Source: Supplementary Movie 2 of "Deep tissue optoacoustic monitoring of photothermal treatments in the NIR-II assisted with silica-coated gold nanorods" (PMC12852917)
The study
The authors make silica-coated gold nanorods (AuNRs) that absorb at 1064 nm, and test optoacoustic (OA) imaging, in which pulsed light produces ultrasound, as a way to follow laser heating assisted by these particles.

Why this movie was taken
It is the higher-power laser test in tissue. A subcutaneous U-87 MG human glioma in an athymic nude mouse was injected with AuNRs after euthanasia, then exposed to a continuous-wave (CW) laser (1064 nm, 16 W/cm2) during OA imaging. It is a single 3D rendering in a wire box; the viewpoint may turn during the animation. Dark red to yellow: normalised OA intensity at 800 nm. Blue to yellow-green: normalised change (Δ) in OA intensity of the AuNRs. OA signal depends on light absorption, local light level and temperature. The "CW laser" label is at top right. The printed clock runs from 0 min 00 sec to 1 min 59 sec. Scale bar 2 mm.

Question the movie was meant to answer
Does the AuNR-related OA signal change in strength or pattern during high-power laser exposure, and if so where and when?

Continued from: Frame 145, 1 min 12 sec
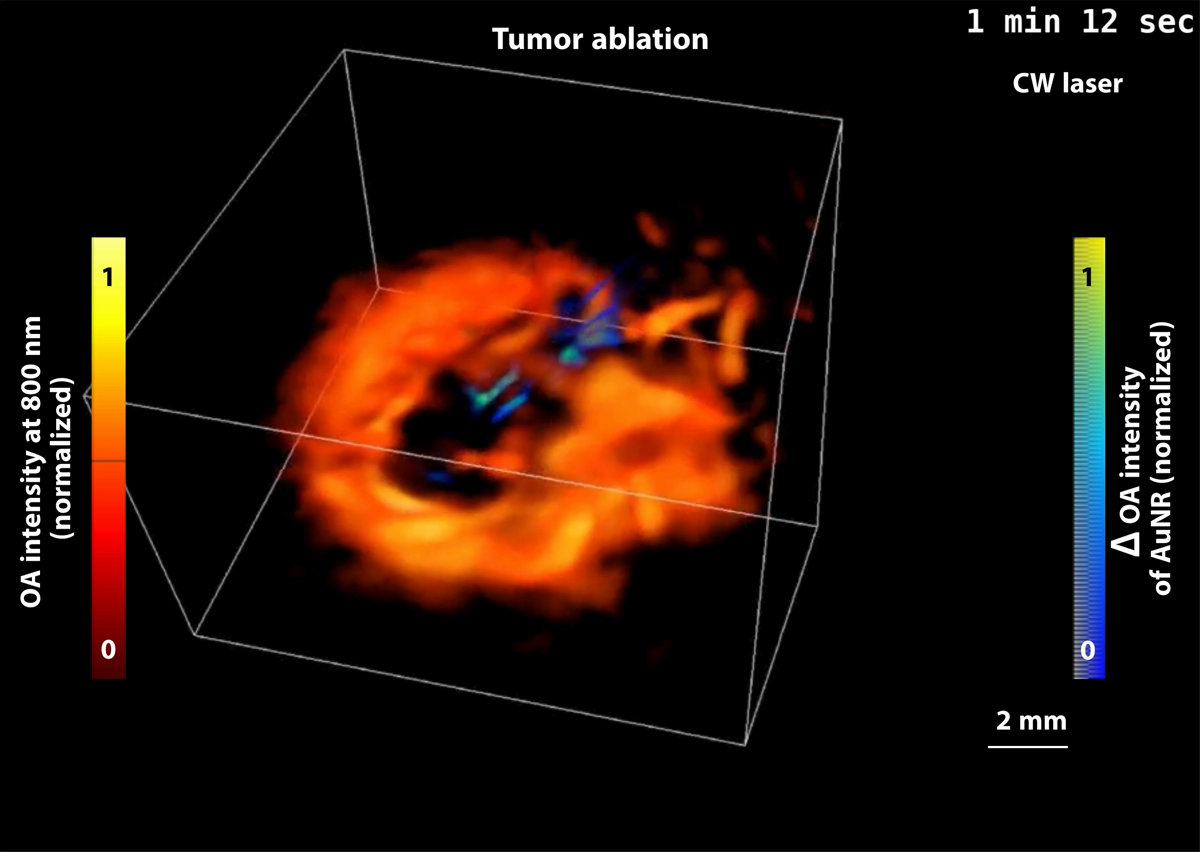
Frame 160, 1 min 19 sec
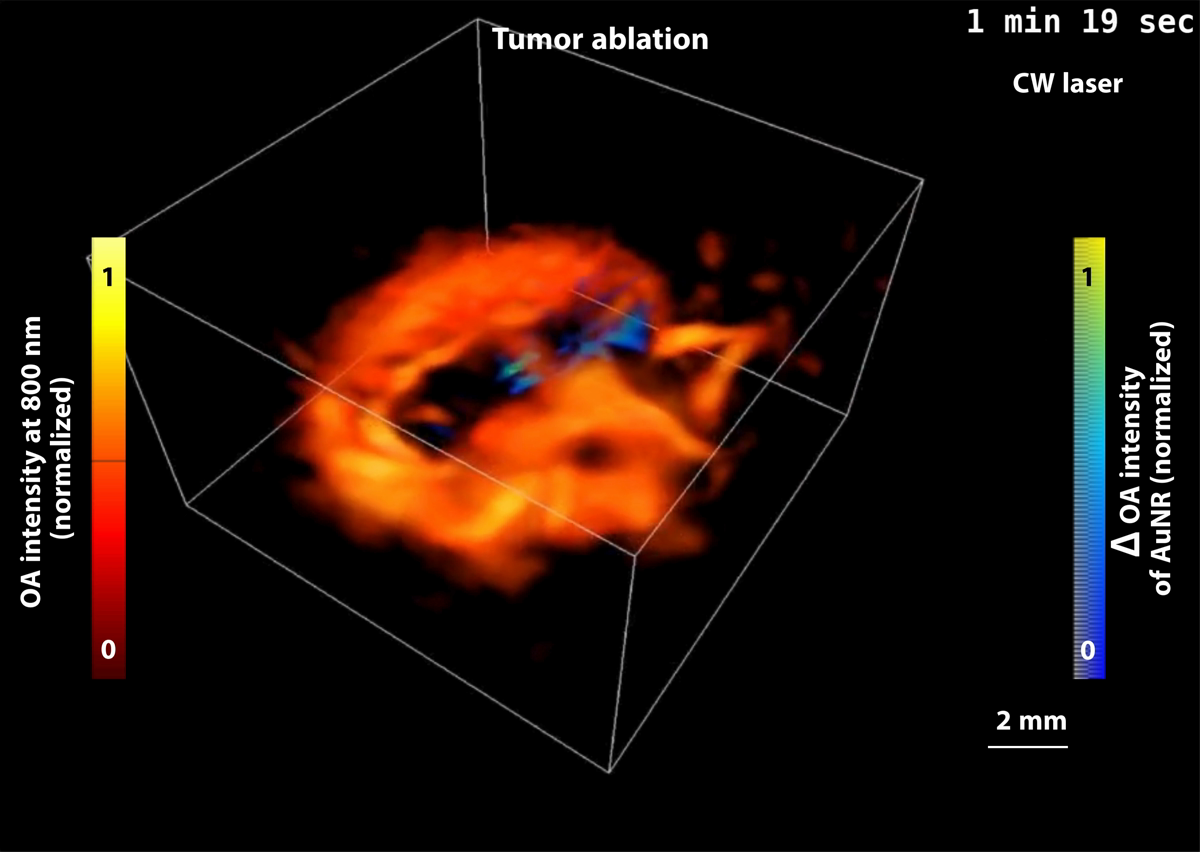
The nanorod-loaded tumour is probably cooling: its AuNR signal drops between one and three seconds after the beam disappears. The mid-level bridge node loses about 30% of its displayed strength from 73 to 75 seconds and does not recover by 79 seconds. The stronger lobe's strands lose about 10% at the same time, then hold. Tissue overlap does not increase during the drop, and the two parts fall together, so a changing view explains it poorly. The dip at 79 seconds in the strands is different, because 800 nm tissue is then sliding across them.

A fall within about two seconds fits loss of heat by conduction from small, strongly heated spots into warm but cooler surroundings, and loosely mirrors the fast rise when heating began. A stepwise update of the map could sharpen it. Most of the strands' signal remains, so much of it comes from nanorods that still absorb, or from slower-fading warmth across the whole deposit.

The strands are only a few tenths of a millimetre wide, and temperature differences on that scale should even out in well under a second. Their fine pattern therefore probably reflects surviving nanorods and local light rather than trapped heat.

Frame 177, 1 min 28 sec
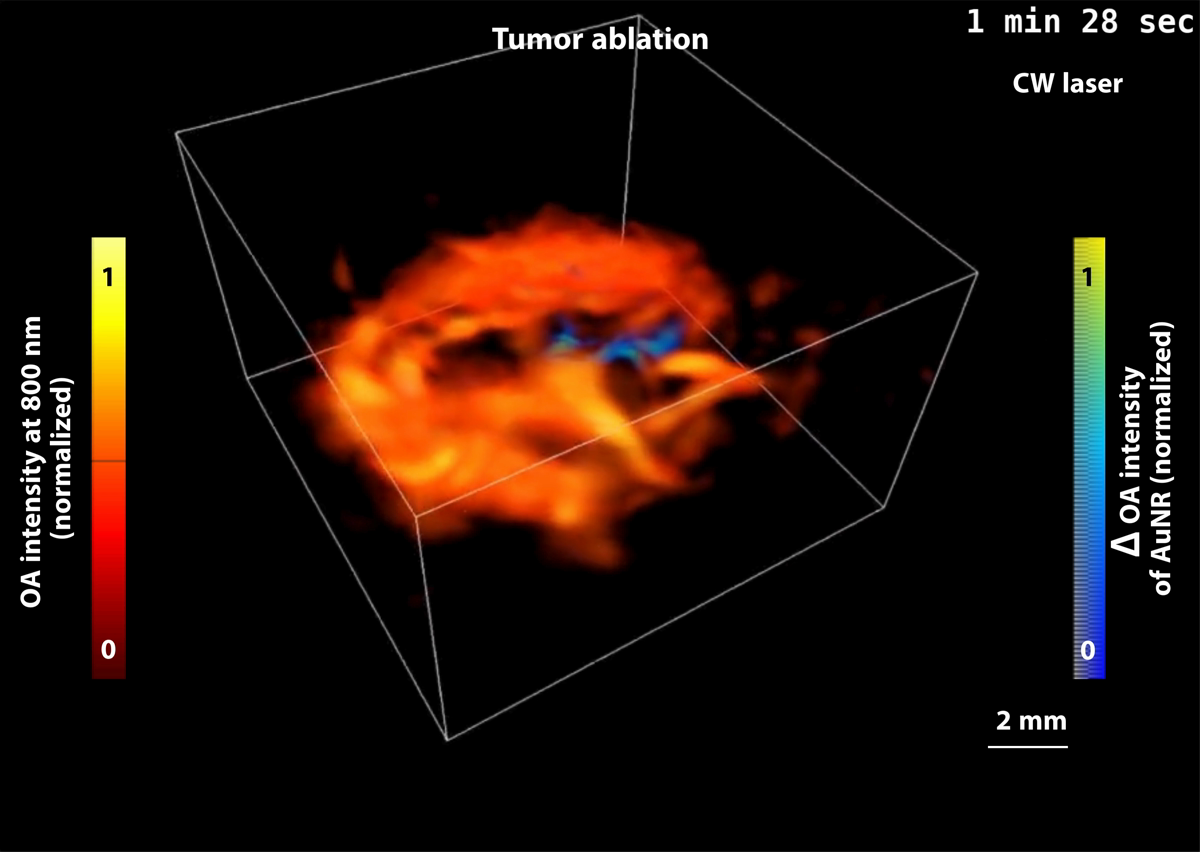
The nanorod-loaded tumour shows no continuing fall in AuNR signal up to 16 seconds after the beam disappeared, beyond the drop seen at 73 to 75 seconds. The stronger lobe looks smaller and greyer at first, as tissue signal blends across it, then a compact mid-level spot stands out again near the end. The weaker lobe narrows into a low-to-mid-level band along the cavity edge, and its brightest patches hold or become slightly clearer.

This pattern fits a small, fast-cooling component that has already left, followed by signal from surviving nanorod absorption and perhaps broad warmth that fades too slowly to see. In unperfused tumour, conduction over several millimetres takes tens of seconds. A modest thermal loss could also hide behind the tilt, which foreshortens both lobes and brings shell tissue across them. The spot across the cavity slips out of sight behind that tissue, so its disappearance is not evidence of cooling or particle loss.

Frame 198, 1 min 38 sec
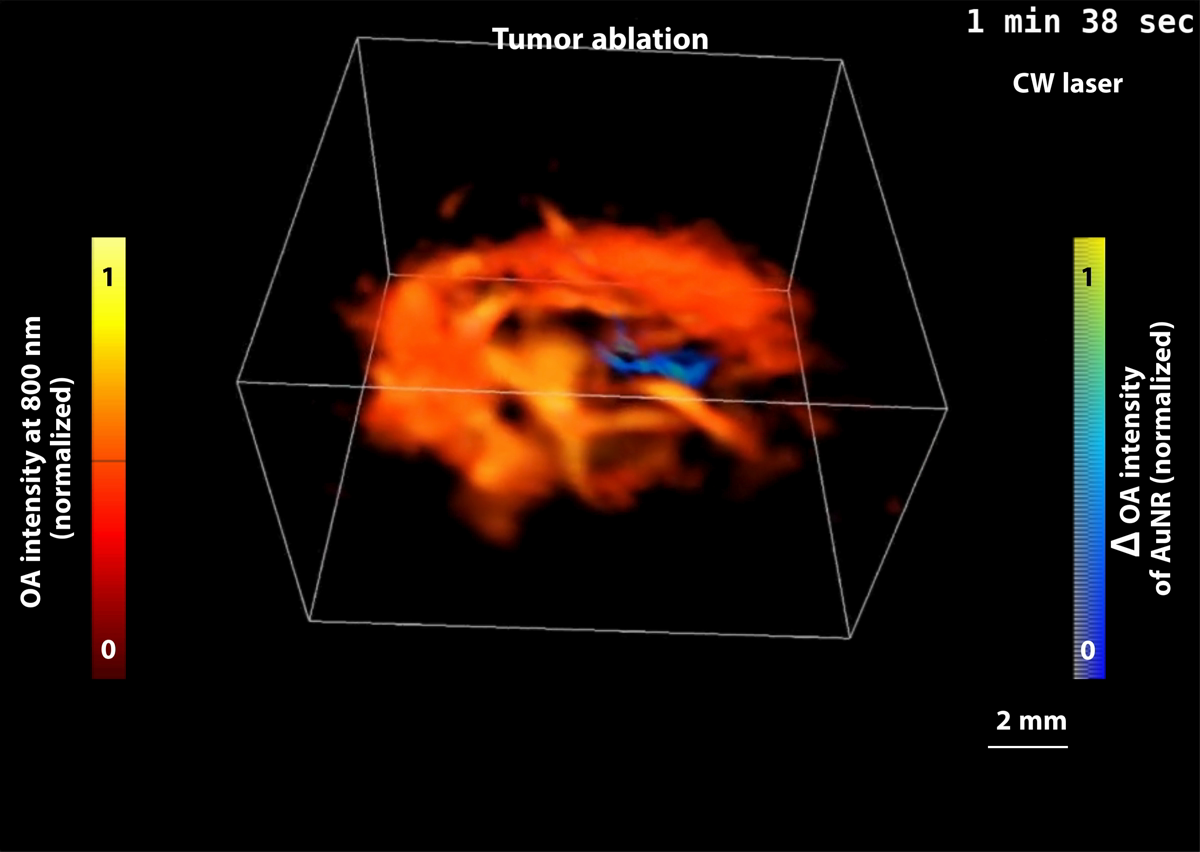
The nanorod-loaded tumour shows no sustained cooling signal between 16 and 26 seconds after the beam disappeared. The stronger lobe's compact spot keeps its strength until about 94 seconds, then dulls to a thin, greyish strand as 800 nm tissue slides over it. The weaker lobe looks lower overall by 98 seconds, but its brightest patches keep or slightly raise their strength. What changes is that more of its low-level face comes into view as the lobe turns and broadens.

The remaining signal therefore probably comes mostly from nanorods that still absorb, with any residual warmth fading too slowly, or by too little, to stand out from the rotation. Conduction through a broadly warmed, unperfused tumour could be that slow. With no beam drawn, further laser-driven reshaping is unlikely. Whether either lobe has fallen below its pre-beam level cannot be judged from this angle.

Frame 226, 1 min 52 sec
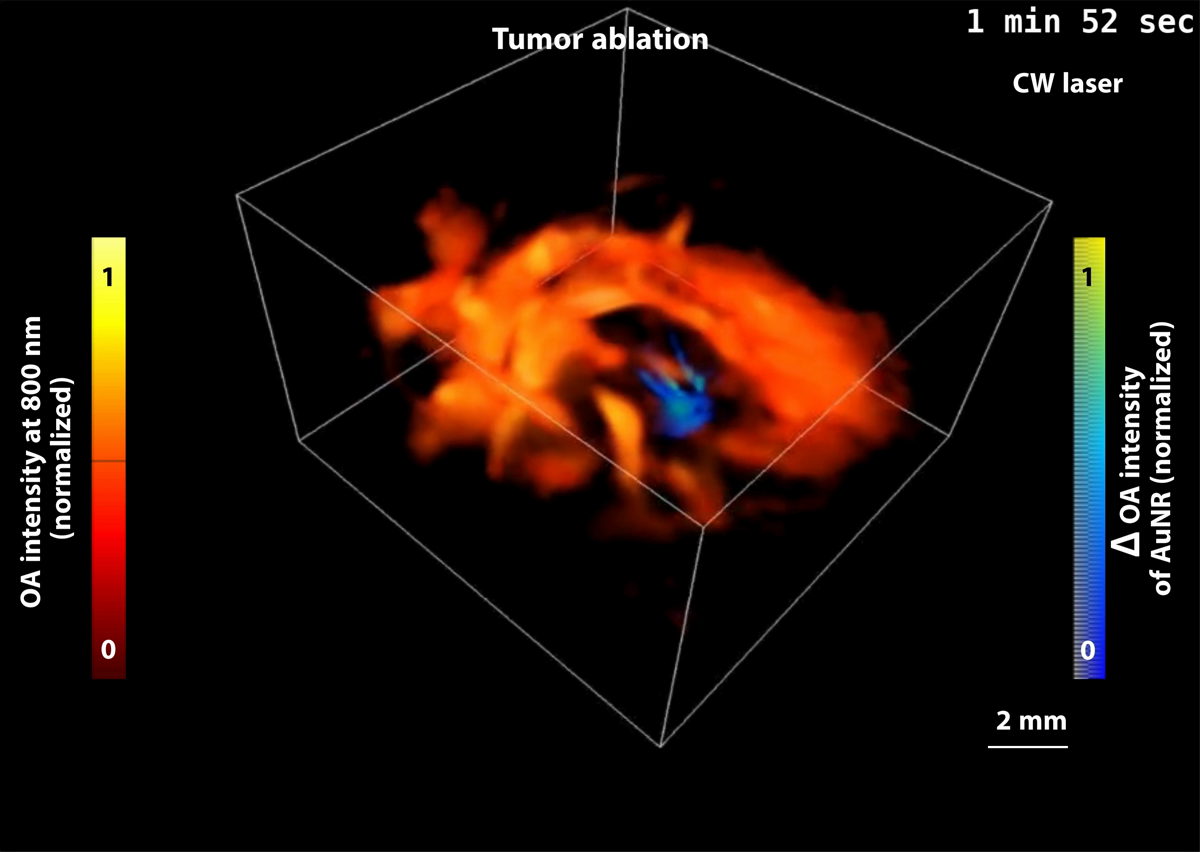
The nanorod-loaded tumour shows no further fall in AuNR signal up to 40 seconds after the beam disappeared, so much of what remains probably comes from nanorods that still absorb, with some residual warmth. The weaker lobe's mid-level centre keeps the same strength throughout, while the lobe looks broader as the cavity opens to view. The stronger lobe's greyish strand gradually opens into several fine strands, with a mid-level spot near their ends. With no beam drawn, renewed warming cannot easily explain that gain; tissue sliding off the strands as the view turns probably can.

The steady weaker lobe is informative because it is almost uncovered here. If much of its signal were still due to warmth, conduction over these 14 seconds should have lowered it, so any remaining excess heat is probably small or very slow to leave.

The originally stronger lobe remains thin and stranded, while the initially weaker one now forms the broader body. That reversal would fit lasting local loss of nanorod absorption or altered tissue optics, but proving it needs the pre-beam viewpoint. Nothing establishes particle migration or the extent of ablation.

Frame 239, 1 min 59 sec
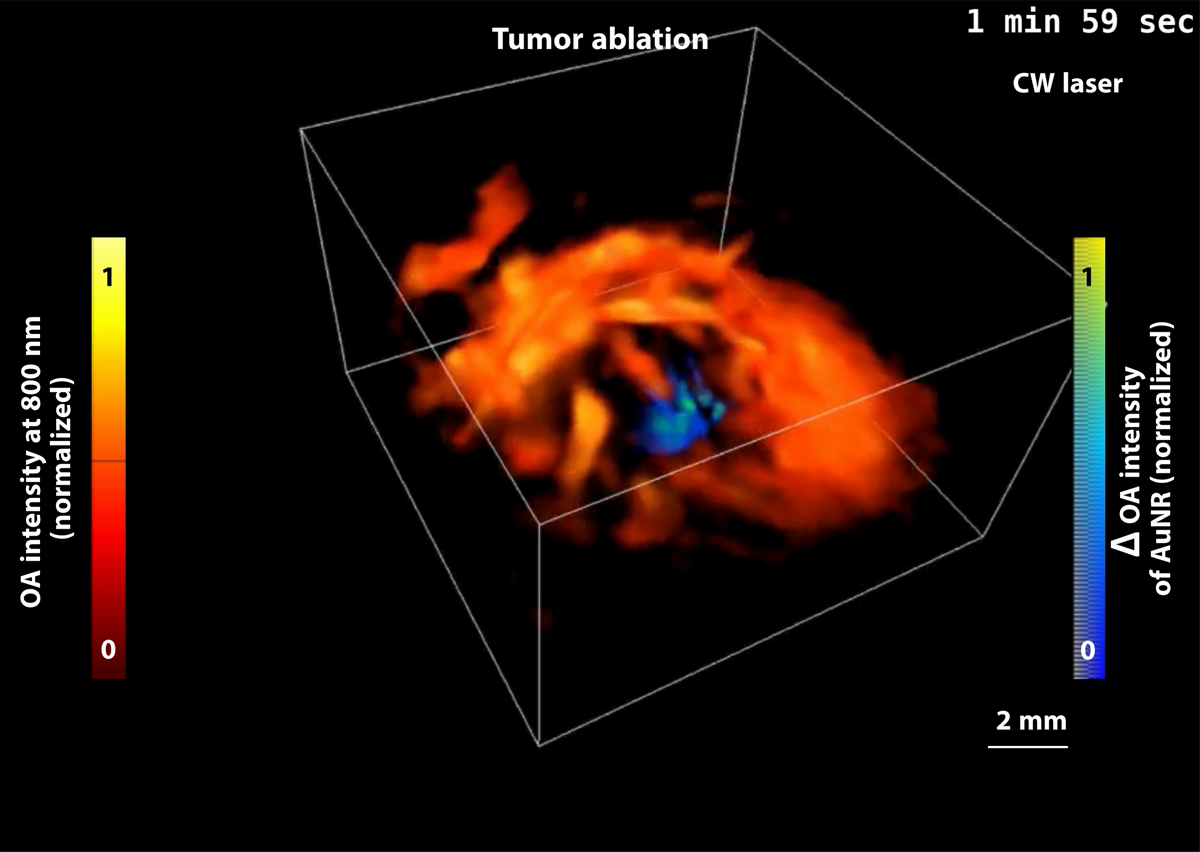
The tumour still holds nanorods that absorb 47 seconds after the beam disappeared, but their pattern has changed. The view has come almost back to where it began, so the deposit can be compared with its unheated state. The area at mid-level values is only about one seventh of what it was: the once continuous mid-level ridge is now a few thin strands with roughly half its former displayed signal. The once-low body has gained modestly, by about 15% on average with a mid-level centre. The small satellites are rearranged but not stronger overall, and the area of the whole deposit is little changed.

A few degrees of viewing difference remain, yet the mid-level area changes little over similarly small turns, so the ridge's loss is probably real. It could reflect nanorods that lost absorption, coagulated tissue redirecting light, or heat-altered tissue shifting the signal out of register with its baseline. The body's gain could be residual warmth or more light reaching its particles.

Within this last interval the strands seem to gain a few mid-level spots as an 800 nm tissue strand slides off them. The 800 nm shell matches its first view closely, which suggests a fixed reference. The persistent deposit argues against wholesale loss of absorption, and neither particle migration nor the extent of ablation is shown.

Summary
Gold nanorods in this dead mouse's glioma graft absorb light and heat the tissue around them. OA signal rises with absorption, local light and temperature, and without blood flow heat leaves mainly by conduction. The AuNR deposit lay in the weak-signal core, inside a shell of probably blood-rich tissue. It was steady for 24 s, although a drawn beam appeared at 20 s. At 24 s AuNR signal jumped in both lobes, then climbed slowly to a plateau by about 38–43 s, which fits warming. At about 48 s the stronger lobe abruptly broke into strands, and at 56 s it dropped again. The beam vanished at 1 min 12 s. Between 73 and 75 s the bridge node lost about 30% of its displayed strength and the strands about 10%, which fits fast local cooling. No sustained fall followed.

The last frame returns almost to the first viewpoint. The original mid-level ridge is now a few thin strands, while the once-low body is modestly stronger. The 800 nm shell is almost identical, so it is probably a fixed anatomical reference.

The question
Largely answered for when and where, not for why. AuNR signal changes in strength and pattern: a rise in both lobes at 24–25 s, a sudden stranding of the stronger lobe at 48–49 s, a loss there at 54–57 s, and a drop just after the beam ends. Each is faster than the turning view can explain, although stepwise updating of the map may sharpen them. Slower changes in apparent size are unreliable: in the companion heating movie, a deposit whose first and last views match varies about ninefold in displayed area as the view turns. The matched views at 0 s and 1 min 59 s show the net result: mid-level area falls to about one seventh, while total deposit area hardly changes. Temperature, nanorod reshaping, altered tissue optics and ablation cannot be separated, and no unloaded or unheated control is shown.

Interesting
1. The ridge broke up in sudden steps during exposure and remains depleted 47 s after the beam. Sudden steps fit tissue shrinkage, coagulation, gas or altered sound speed misaligning the signal better than gradual nanorod reshaping, but do not exclude it. I am fairly confident of the pattern change, not its cause. Spectra before and after full cooling, ultrasound for gas or displacement, and electron microscopy of recovered nanorods would test this.

2. The initially weak body ends about 15% above its starting level and is steady over the last 20 s. Residual warmth could explain this, or less absorption or scattering elsewhere could let more light reach its particles. My confidence in the gain is moderate, in the cause low. Longer cooling, thermometry and fluence modelling could separate these.

3. Weak AuNR-channel haze appears among outer tissue strands from about 28 s, peaks near 50 s and fades while the beam is still drawn; it is not evident there before the beam or at the end. It may be superficial native absorbers warming, sparse nanorods, gas, or background. That it rose is fairly secure; its fading is less so, because overlapping strands can hide it. An irradiated, nanorod-free tumour from a fixed viewpoint, followed by gold mapping in sections, would help.

